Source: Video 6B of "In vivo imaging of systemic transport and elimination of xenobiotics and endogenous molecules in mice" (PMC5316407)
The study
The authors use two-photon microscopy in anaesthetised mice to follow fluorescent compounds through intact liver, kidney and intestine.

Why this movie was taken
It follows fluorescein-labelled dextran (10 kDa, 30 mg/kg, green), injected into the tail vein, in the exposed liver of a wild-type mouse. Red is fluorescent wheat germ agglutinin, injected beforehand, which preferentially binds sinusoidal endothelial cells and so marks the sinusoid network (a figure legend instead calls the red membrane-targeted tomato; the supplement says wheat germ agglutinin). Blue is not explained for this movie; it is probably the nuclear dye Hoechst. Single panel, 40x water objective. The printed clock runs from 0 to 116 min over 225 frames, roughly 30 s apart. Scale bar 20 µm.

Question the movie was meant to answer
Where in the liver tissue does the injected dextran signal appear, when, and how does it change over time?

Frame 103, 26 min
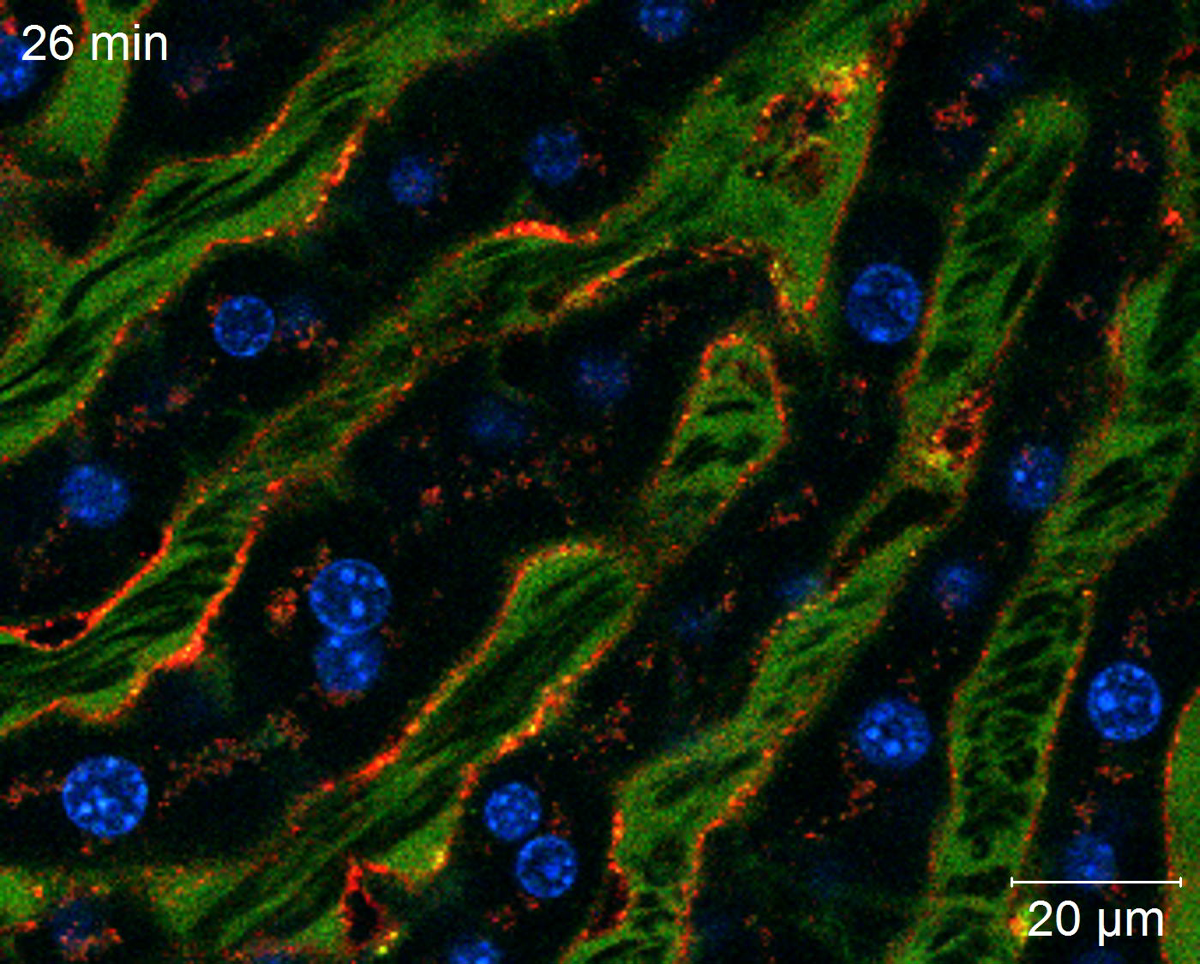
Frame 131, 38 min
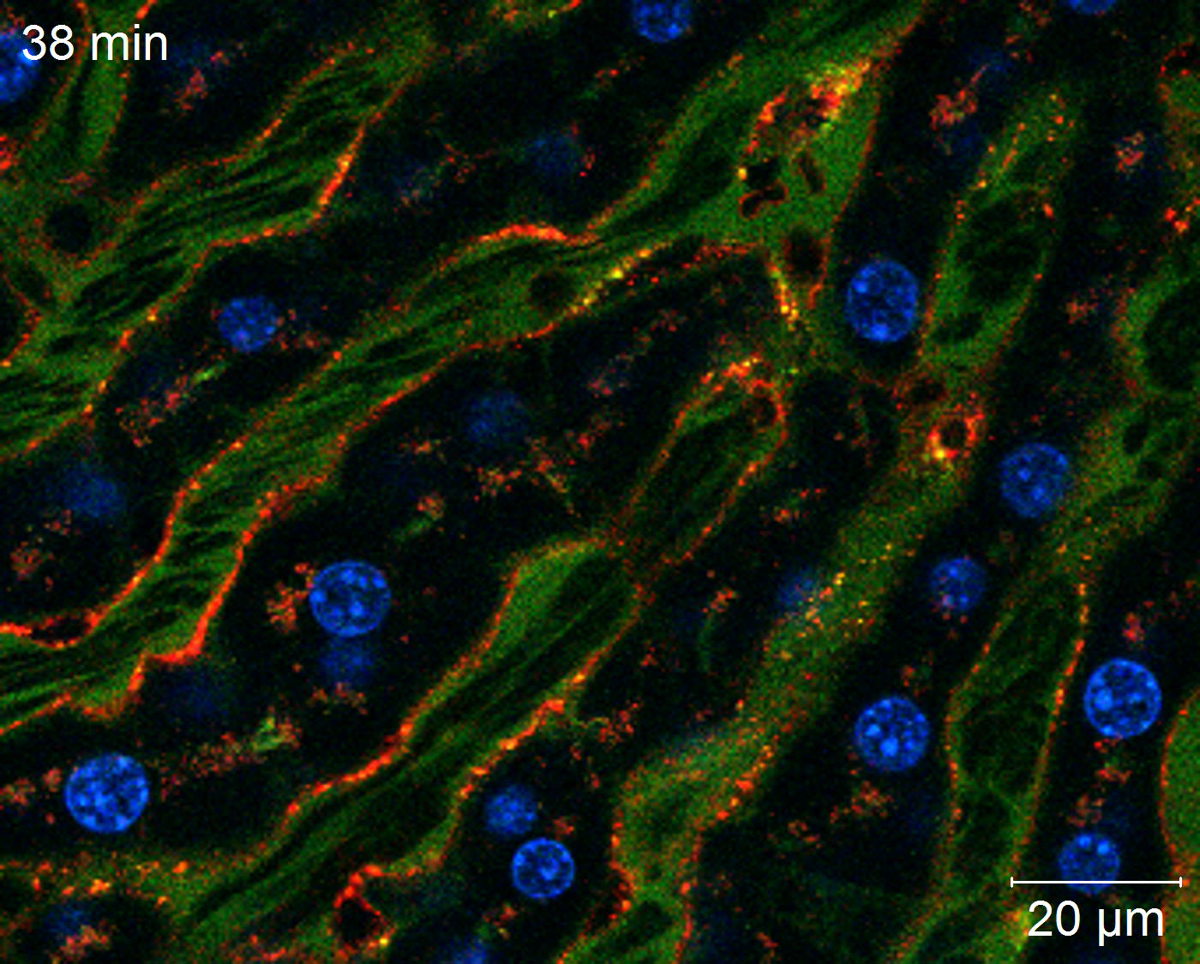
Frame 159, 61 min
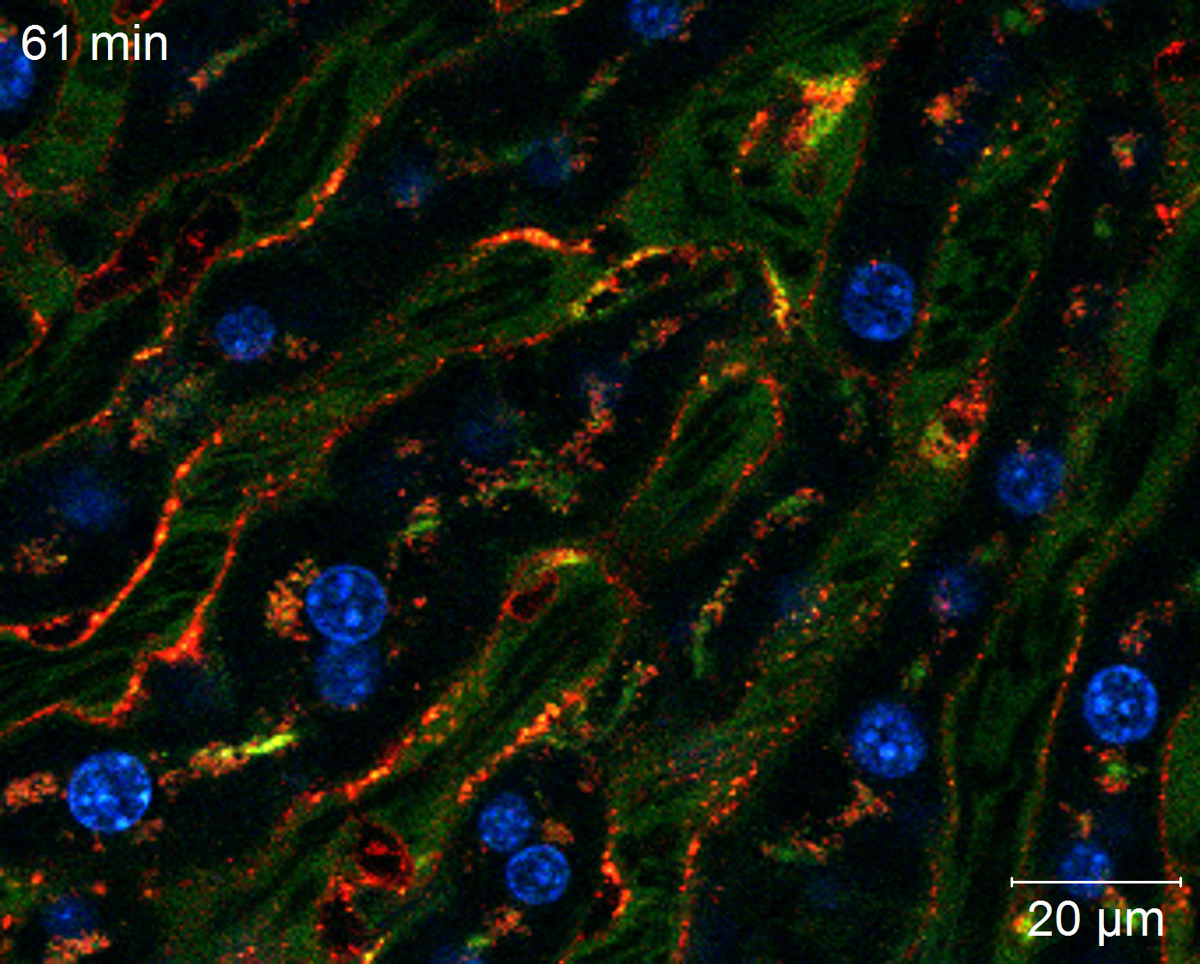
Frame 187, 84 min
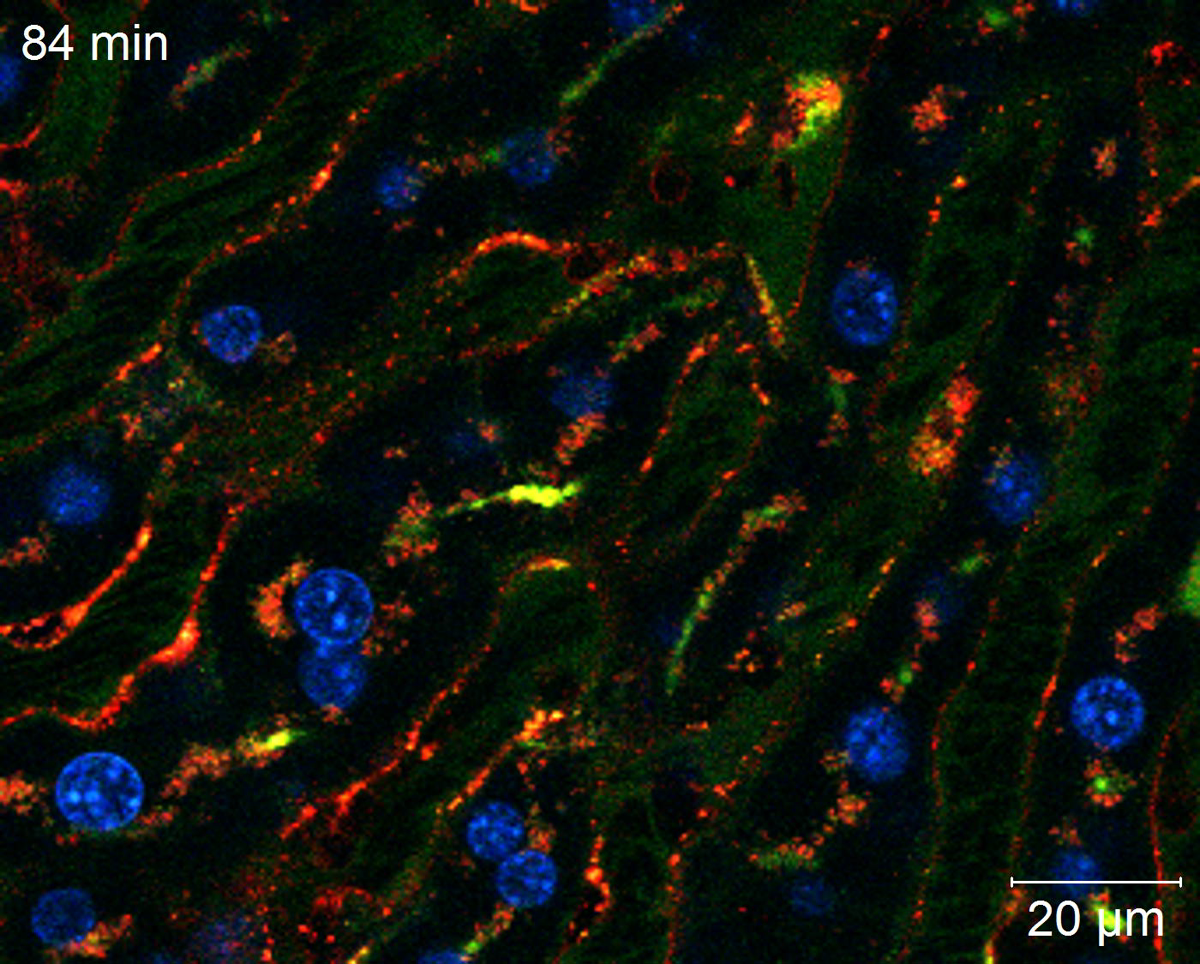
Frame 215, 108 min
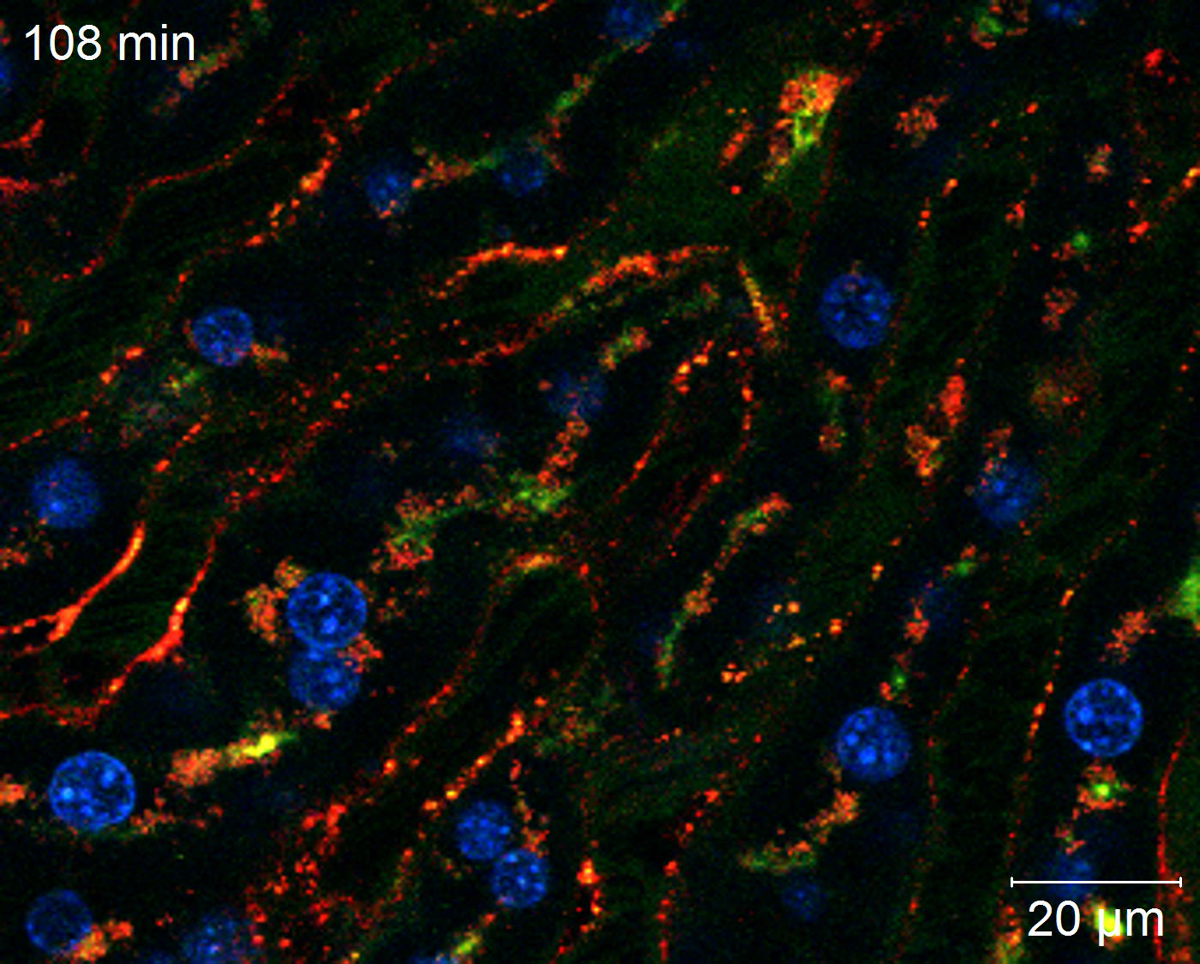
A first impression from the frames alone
Canaliculus-like segments gain dextran signal asynchronously, tens of minutes after the plasma peak. Seen: the granule-row segment is detectable at about 23-26 min and bright by 41-52 min. The segment above the stacked nuclei becomes obvious only at about 57-63 min and is near the display limit at 84-89 min. Both later exceed plasma clearly. Known: canaliculi normally exclude 10 kDa dextran, and a small organic anion usually reaches bile within minutes. Inference: the lag and neighbour-to-neighbour differences fit slow endocytic passage, lysosomal discharge or locally differing bile flow better than uniform paracellular leak. Focus drift could create part of the asynchrony.

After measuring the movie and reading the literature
Dextran enters bile channels late; focus exaggerates staggering
Injected dextran shows up in the liver's tiny bile channels tens of minutes after its peak in blood, as the authors already reported, and the late first appearance of one channel relative to its neighbour is a focus effect, although that channel still brightens about 20 minutes later for reasons this movie cannot settle.

Limits first: the tests that would settle the cause (a focus-corrected volume, a canalicular marker, an endocytosis inhibitor, a second animal) cannot be run on these files.

Hepatocytes share narrow bile canaliculi, sealed from blood by tight junctions. The first reader saw dextran signal enter these channels late, and at different times in neighbouring segments, and took this as favouring slow passage through cells over leakage.

The lateness is seen. In the wide-field version of the same recording, the median of 24 canaliculus-like segments showed no gain at the plasma peak, a few counts by 18-24 min, then a steepening rise while sinusoidal signal fell to about a quarter. The authors report this: detection at about 15 min, progressive enrichment, endocytic uptake, and a plotted curve for one canalicular region.

The stagger is a mixture. The reader's late example, the segment above two stacked nuclei, was said to become obvious only at 57-63 min. It is already a visible green thread at 28-31 min, when the lower nucleus is in focus; it disappears as the plane moves and returns with that nucleus. Green-dominant pixels in it follow the nucleus (rho 0.72, n=64), while the granule-row segment runs opposite (-0.61). So the late appearance of this one segment, of one tested, is a focus effect.

But focus is not the whole story. Using only in-focus frames, this segment still reaches +120 and +200 counts about 23 and 19 min after the granule-row segment. That segment is focus-stable and earliest of 16 stable segments. A thinner or deeper lumen could scale one shared curve and produce the same lag; the brightness ratio at 31 and 54 min allows it, and clipping hides the rest. Across the field, jitter is shared with opposite signs, as drift predicts, and jittery segments have more scattered onsets (p 0.012), but not significantly more scattered +60 times (p 0.20), and jitter does not predict individual deviations. Relative spread at +60 is 12% in stable dextran segments and 13% in bile-acid filling, so stagger is not clearly peculiar to dextran.

Mechanism is inferred. Entry accelerates as plasma declines, which argues against leak without delay and fits delayed endocytic passage. Late junction failure, reduced bile flow and secreted free dye remain open.

Verdict: lag confirmed and already published; staggering partly a focus effect, with an unresolved remainder seen in one pair of segments; low interest.

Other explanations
1. Genuine neighbour-to-neighbour differences in filling beyond thickness and depth. For: A is stable and early; A leads in-focus B by about 20 min at equal brightness; in the large set, +15 onset is later toward the right of the field (rho 0.84). Against: A's clipping leaves pure amplitude scaling open; the gradient vanishes for t50 (rho 0.04) and could be tilt; relative spread at +60 resembles CLF. About 0.2 as the main cause of the A-B difference.
2. Focus drift alone. For: B's disappearance and return. Against: the matched-focus brightness lag, and the non-significant +60 tests. About 0.05 as the whole story.
3. Paracellular leak following or integrating plasma without delay. Against: no median gain at plasma peak and accelerating entry as plasma falls. The stagger does not bear on it. About 0.1. Late junction opening or failing bile flow under anaesthesia cannot be excluded, about 0.2.
4. Free fluorescein or fragments secreted by transporters. The green signal reports dye, not intact dextran. Against: no early CLF-like phase. Untested; about 0.15 (may combine with delayed passage).
5. Autofluorescence, bleed-through or photodamage as the signal itself. Against: A is green-dominant at 23-25 min (G 86, R 54) and B forms a green thread separate from red granules. About 0.05.

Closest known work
PMC5316407 (opened, the source) is nearest: same lag, enrichment and endocytic reading, from one canalicular ROI. What is left beyond it is only the spread among segments, which is partly focus and not established as biology. PMC7527507 (opened; highlight of Vartak 2020): small molecules spread in canaliculi by diffusion without measurable directed flow; bears on 'locally differing bile flow', but used a photoactivated small dye. PMC5341010 (opened, passages): highlight of the source, no segment timing in what I read. PMC4582071 (opened, passages): transcytosis of membrane proteins to the canaliculus; nothing on dextran timing in the passages returned. PMC4070386 (abstract only): lysosomal exocytosis toward the canaliculus for copper, a precedent for a release step. Nine searches found no report of staggered dextran filling, but cover only open titles and abstracts.

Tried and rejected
My first draft called the stagger mostly focus drift; the matched-focus test went against that and the claim was narrowed to B's first appearance. Red-subtracted green gave false plateaus near 125 where both channels clip, so raw green was used for kinetics. Raw green of B against its nucleus was null over 20-58 min; red-subtracted green (rho 0.75) and green-dominant pixels (0.72) were positive. Jitter against absolute deviation was null; +60 scatter by jitter group was not significant at any cut. Time to 50% of maximum is biased by clipping; fixed-window ratios are unstable for dim segments. The +15 pile-up near 31 min partly reflects many frames sharing that clock time. Times come from hand-read clock stamps, good to about 1 min. An 'upper thread' ROI was dominated by plasma and dropped. Segments overlapping sinusoids or with early plasma signal were excluded from the field analysis.

